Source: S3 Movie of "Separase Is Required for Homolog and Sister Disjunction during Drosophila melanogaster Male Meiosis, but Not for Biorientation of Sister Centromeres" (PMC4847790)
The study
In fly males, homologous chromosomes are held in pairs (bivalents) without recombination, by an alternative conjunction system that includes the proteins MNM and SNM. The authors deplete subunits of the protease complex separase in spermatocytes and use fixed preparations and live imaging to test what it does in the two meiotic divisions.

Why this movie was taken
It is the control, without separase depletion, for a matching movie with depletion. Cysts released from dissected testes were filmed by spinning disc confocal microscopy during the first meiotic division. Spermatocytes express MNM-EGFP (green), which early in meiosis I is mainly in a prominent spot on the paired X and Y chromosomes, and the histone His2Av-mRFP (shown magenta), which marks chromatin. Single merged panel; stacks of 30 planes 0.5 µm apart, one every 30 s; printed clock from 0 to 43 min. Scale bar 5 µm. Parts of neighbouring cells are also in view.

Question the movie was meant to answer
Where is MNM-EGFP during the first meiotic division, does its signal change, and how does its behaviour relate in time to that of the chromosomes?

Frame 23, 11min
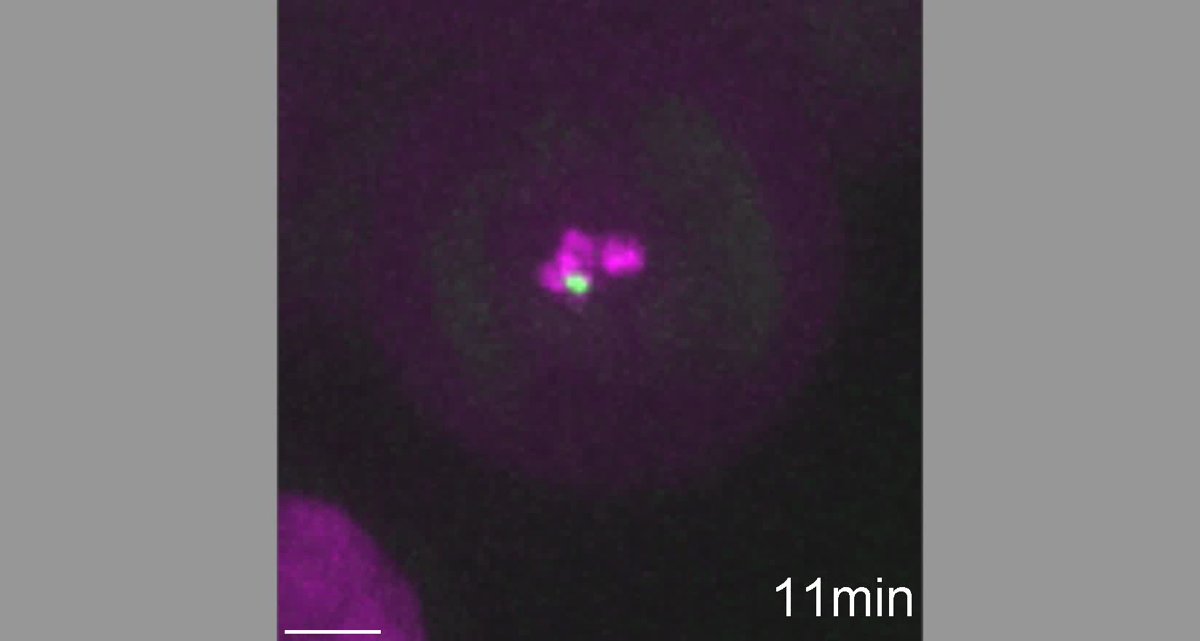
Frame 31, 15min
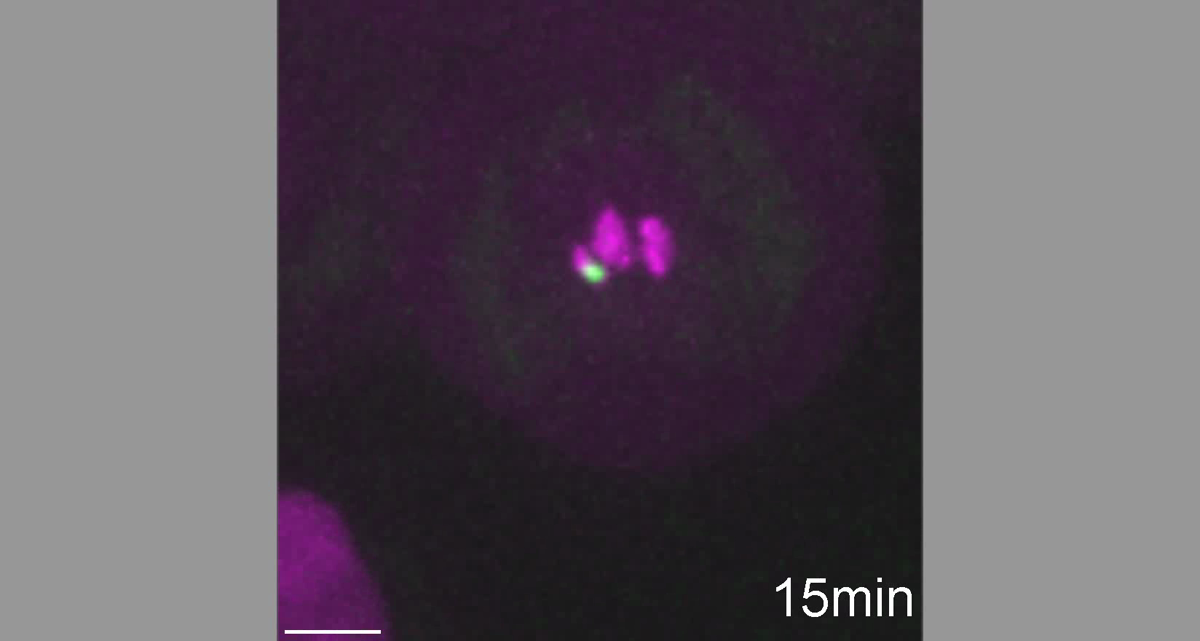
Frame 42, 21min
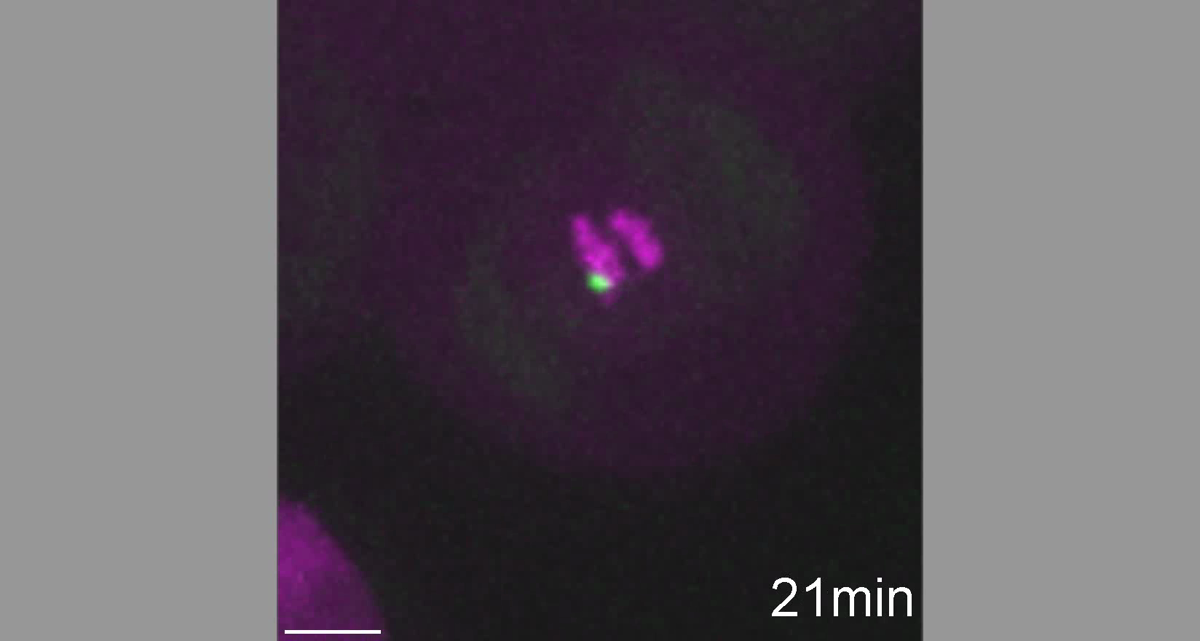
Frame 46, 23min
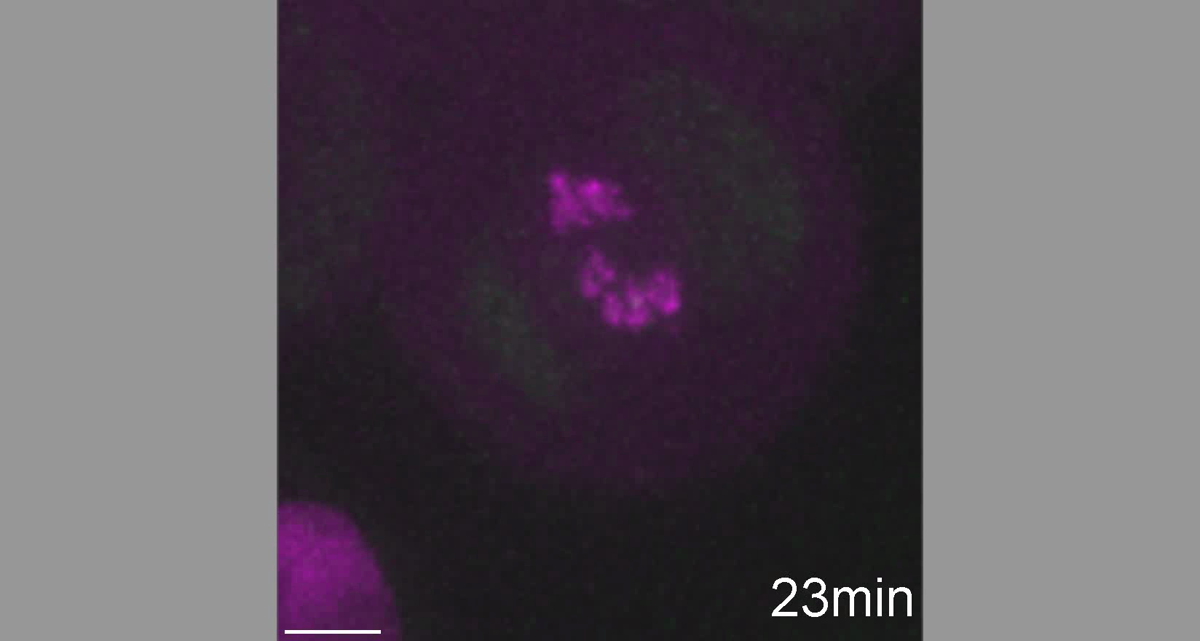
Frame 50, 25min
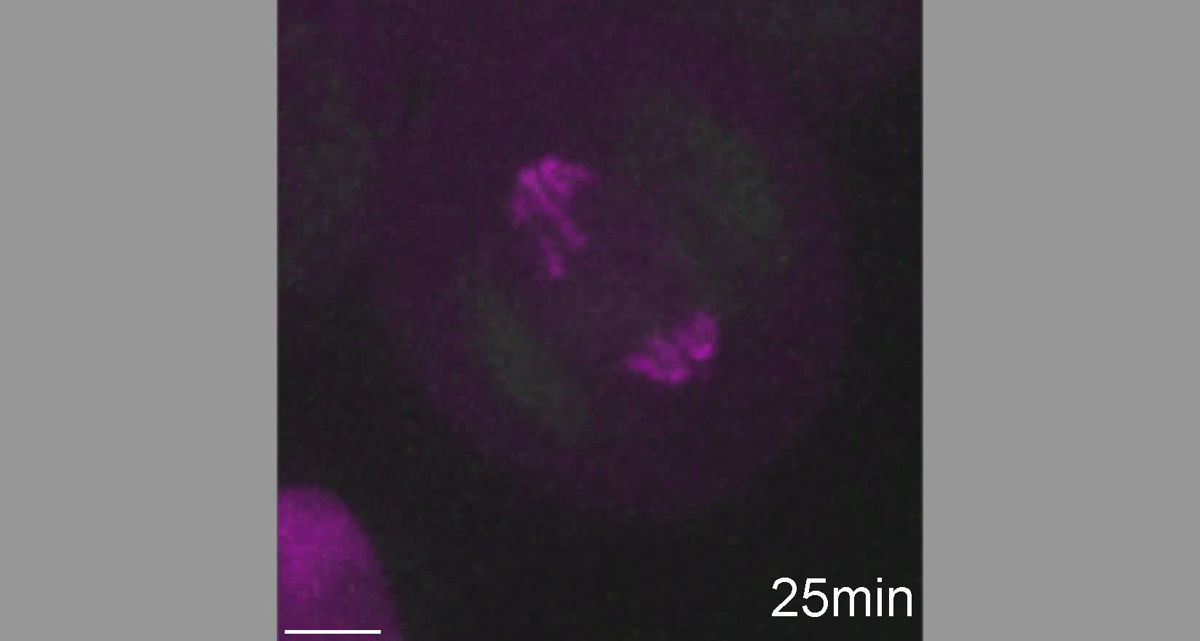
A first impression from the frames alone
The X–Y bivalent enters anaphase off the equator, so the laggard may lag because it starts in the wrong half-spindle. Seen: from about 15 to 21 min the MNM-EGFP spot sits at or near the lower pole-facing end of the inner autosome, roughly 1.5–2 µm by eye from the autosomal midline. At 22 min the stretched MNM rod and its chromatin lie level with the lower autosomal homologues, not between the sets. At 23 min the chromatin lobe still borders the lower set. About 30 s later it is midway, and it then joins the upper set. Inference: the putative X must cross the equator to reach its pole. A longer path from an offset start could explain its delay without slower release of conjunction, and the notes did not consider this. It would also mean anaphase started while one bivalent was not centred, so the cell tolerates a bi-oriented but off-centre X–Y pair. Established: asymmetric bivalents can balance away from the equator, and X–Y separation often lags. Projection of a tilted spindle could create part of the offset.

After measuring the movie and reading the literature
Sex chromosomes start off-centre but mainly release late
In one dividing fly sperm-precursor cell the joined X and Y chromosomes sit about one micrometre off the middle of the other chromosomes, which probably adds to, but does not by itself account for, one of them trailing behind.

What could not be tested comes first. The claim that an off-centre start makes the sex chromosome lag needs 3D positions against labelled poles and a correlation across control cells. Neither can be run: there are no stacks, and just 1 control cell carries the MNM marker. The cause is untested.

In fly male meiosis the X and Y are held together at one site, marked here by MNM-EGFP, until separase frees them. In this cell the site lies about 1.15 µm (0.63-1.68) from the autosome midline just before anaphase, not 1.5-2 µm; the larger figure comes from ignoring the tilted axis. Evidence against a large offset is that the spot was only 0.4-0.5 µm off a few minutes earlier, is under 1 µm from the outer autosome's level, and had chromatin beside it near the midline (all at 60 deg). In early anaphase the stretched rod does lie level with the lower autosomes, at +1.45 µm where that set is at 1.87. A chromatin mass then crosses the midline and joins the upper set. X and Y are not told apart, and projected intensity is not conserved, so its identity is likely rather than proven.

Offset alone does not fit the size of the lag in this cell. The laggard is 3.66 µm behind the upper set at 23 min, against a largest measured offset of 1.8 µm, and the spot's gap grew from 2.18 to 3.31 µm in half a minute while the pair was still joined. I infer that offset contributes about one third (17-49%) and a start 1-1.5 min late contributes the rest. This treats the spot as the bivalent's position, and the two effects may share a cause.

Other movies do not settle it. Trailing masses appear in 3 of 5 S1 control cells measured, but X-Y is unmarked; even the well-centred plate of one cell is wide enough to hide such an offset. An off-midline spot is clear in 1 of 3 S4 cells, with separase depleted.

The source's Fig 2B very likely shows this cell, with the offset and the lone mass visible but not discussed. The nearest paper opened, PMC7529252, already reports that sex chromosome separation lags and calls its delayed splitting characteristic; PMC6538143 reports a slight delay. What remains new is a small offset and a midline crossing, in one projected cell. That is a modest lead, testable in the centromere-tracked movies of PMC7529252.

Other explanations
1. Offset path length alone (about 12%). For: the offset exists, and the laggard crosses the midline. Against: the gap of 3.66 µm exceeds the largest measured offset, 1.8 µm; the spot's gap grows while the pair is still joined. S1 does not decide this: cell C2's compact plate is centred within 0.1 µm of the pole midpoint and still gives trailing masses, but the plate's radius is about 1.7 µm, so an X-Y offset of about 1 µm could be hidden.
2. Metaphase offset largely a projection or tilt effect (about 20% for the offset, not the lag). For: in-plane axis choice alone moves it from about 0.7 to 1.8 µm at frame 42; out-of-plane tilt is unknown; the lobe lies near the midline. Against: at frame 44 the rod is still at +1.45 µm with the lower set's centre at 1.87.
3. Trailing long arms of an acrocentric X (about 13%). For: parallel rods trail at frames 48-51. Against: the laggard's centroid, not just its tail, is on the wrong side at frame 46.
4. Laggard is an autosome or a fragment (about 5%). For: intensities are not conserved in projection. Against: four autosomal masses have separated at frame 44; the laggard is 62 units versus about 80-89.
(Percentages for 1, 3 and 4 share the main cause with the best reading, plus about 5% other.)

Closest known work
Nearest, opened in passages: PMC7529252. With MNM-EGFP and centromeres at 10 s intervals, MNM loss starts with rapid autosome movement, 'with sex chromosome separation lagging slightly behind'; the S7 Fig legend says 'characteristic delayed splitting of the sex chromosome bivalent'. Same: late X-Y splitting. Left over: the off-centre start and midline crossing, not found in passages read; its S7 Fig and S5 Movie themselves were not available to view and may show it.
PMC6538143 (opened in passages): the X-Y bivalent 'separates with a slight delay', equatorial plane drawn, in an mnm(l) cell; no offset measured in passages read.
PMC5957430 (opened in passages): bivalents are swept to a central region rather than an equatorial ring; no X-Y offset versus lag in passages read.
PMC7101234 (not opened; abstract): C. elegans lagging X, from lack of pairing.
PMC11477388 (not opened; abstract): trivalent alignment in a mantid.

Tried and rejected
Vertical axis (1.3-1.8 µm) rejected: the sets separate at 49-58 deg. Fixed threshold lost late chromatin; watershed used instead. S1 treated as indecisive after checking plate size: C2 cannot exclude a hidden offset; in C1 a separate side mass 0.67 µm from the pole midpoint precedes trailing masses, which fits a small offset as well as none; whole plates in C4 and C5 lie 0.47 µm off with no isolated laggard in the frames measured. S5's trailing centromeres have faint chromatin and may be Y or chromosome 4. S4 top-left cell: spot about 32 px (1.7 µm) below the autosome centroids at frame 16, axis assumed vertical and no poles marked; the other 2 cells showed no clear offset I could measure.

